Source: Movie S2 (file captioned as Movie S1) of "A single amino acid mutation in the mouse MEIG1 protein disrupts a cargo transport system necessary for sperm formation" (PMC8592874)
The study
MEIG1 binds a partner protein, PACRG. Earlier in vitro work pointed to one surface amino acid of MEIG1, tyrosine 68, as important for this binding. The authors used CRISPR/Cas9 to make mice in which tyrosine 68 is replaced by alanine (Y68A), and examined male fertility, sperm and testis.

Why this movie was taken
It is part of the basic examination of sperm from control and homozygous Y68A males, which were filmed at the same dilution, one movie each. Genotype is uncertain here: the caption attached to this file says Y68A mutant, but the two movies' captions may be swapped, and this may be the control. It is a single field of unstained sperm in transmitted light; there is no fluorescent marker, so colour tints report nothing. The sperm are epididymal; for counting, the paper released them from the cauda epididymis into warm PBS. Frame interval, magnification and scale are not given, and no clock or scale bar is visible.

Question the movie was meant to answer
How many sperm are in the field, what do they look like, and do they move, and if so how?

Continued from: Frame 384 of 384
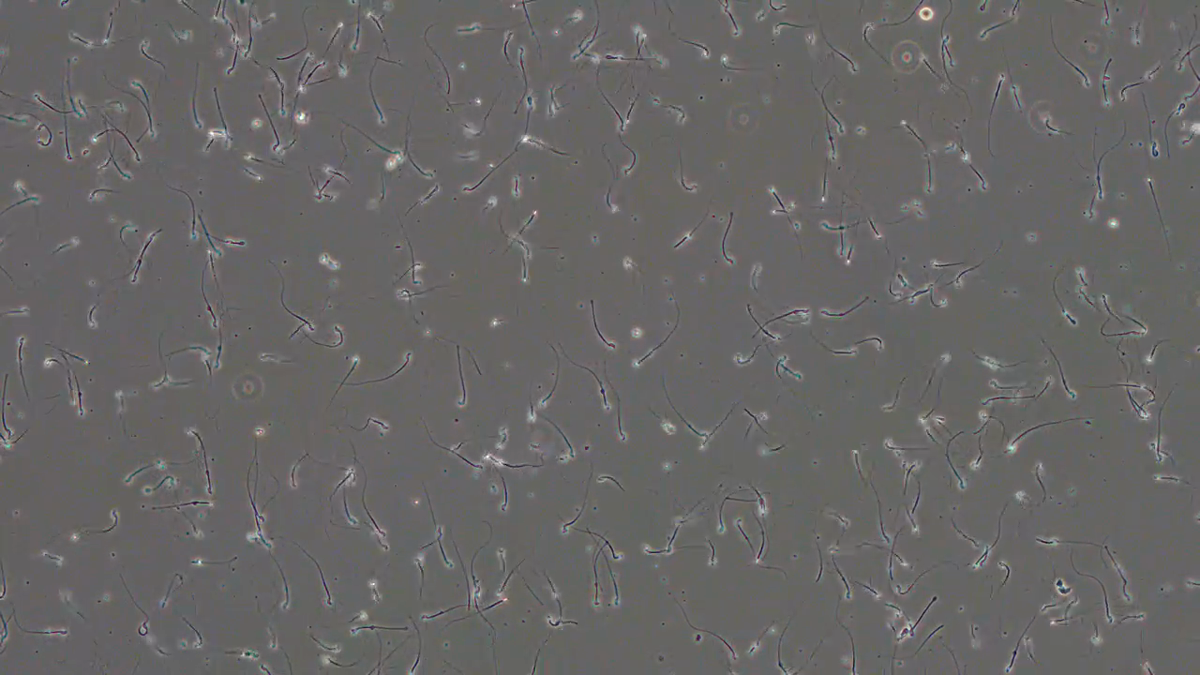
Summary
Sperm swim when dynein slides axonemal microtubule doublets, producing bends that push the cell head-first. With no frame interval, times are frame numbers. At frame 1, about 200 to 300 sperm share the field, many with a small, sometimes hooked head and a long, continuous tail. By frame 26, many are bending and moving, while a little over half of the midpieces that can be detected keep their place and curve, several through frame 384. Loose specks show a slow drift toward the upper left, about a tenth of the pace of the better swimmers. Sperm leave and cross in many directions, some against that drift (frames 156, 232, 347), showing real thrust. Gains per beat are small: one sperm's head rocks every six or seven frames and advances about a sixth of its visible length each time, yet from about frame 15 to the end it swims almost a full loop. Another follows one long arc from frame 156 to the end. A compact bright body outruns the specks on its own curved path and is probably a sperm with its tail out of focus. Sperm meet, overlap and often separate (frames 111, 232, 303). Overall activity shows no decline; the picture is frozen for the first eight or so frames and at frames 380 to 383.

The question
Largely answered for this field. Sperm are abundant, roughly 200 to 300 by estimate (frame 1), and many look grossly normal, though overlap and tails leaving focus prevent a reliable abnormality rate. They do move: many progress head-first (frames 45, 92, 178, 207, 303), some flex around nearly fixed heads (347, 384), and somewhat more than half stay rigid throughout. True speed and beat frequency cannot be given without a scale and frame interval. Widespread motility argues against a failure like complete MEIG1 loss. The companion movie holds far fewer sperm, among many round cells and debris, and only a handful bend, in place. That matches the caption for Y68A, so this movie is probably the control and the captions or files were probably swapped. If so, the pair suggests that Y68A lowers sperm number and motility, but one field each cannot establish this, and neither movie reports fertility or PACRG binding.

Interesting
1. Rigid, long-tailed sperm persist beside active ones (frames 1 to 384), probably in a control sample. They may be dead, stuck to glass or have inactive axonemes. The stillness is clear; the cause is unknown. Viability staining, non-stick chambers and ATP reactivation of demembranated sperm could separate these.

2. Two bright-headed sperm swim in long curves, one in nearly a full loop. In other work, mouse sperm that do not roll circle because their beat is asymmetric (PMC4354980). I am sure of the curved paths, less sure of the cause; glass, or a medium lacking bicarbonate and calcium if PBS was used, could also limit the beat. High-speed waveform and roll analysis in deeper chambers, in genotyped littermates, would test it.

3. Many clumps look like passing encounters: sperm leave a bundle (frame 111) and pass through a clump (232), while a small star-shaped group gathers late (373 to 384). I am fairly sure some contacts are weak, but unsure whether sperm adhere. Three-dimensional tracking, gentle flow and comparison with simulated random encounters could tell.

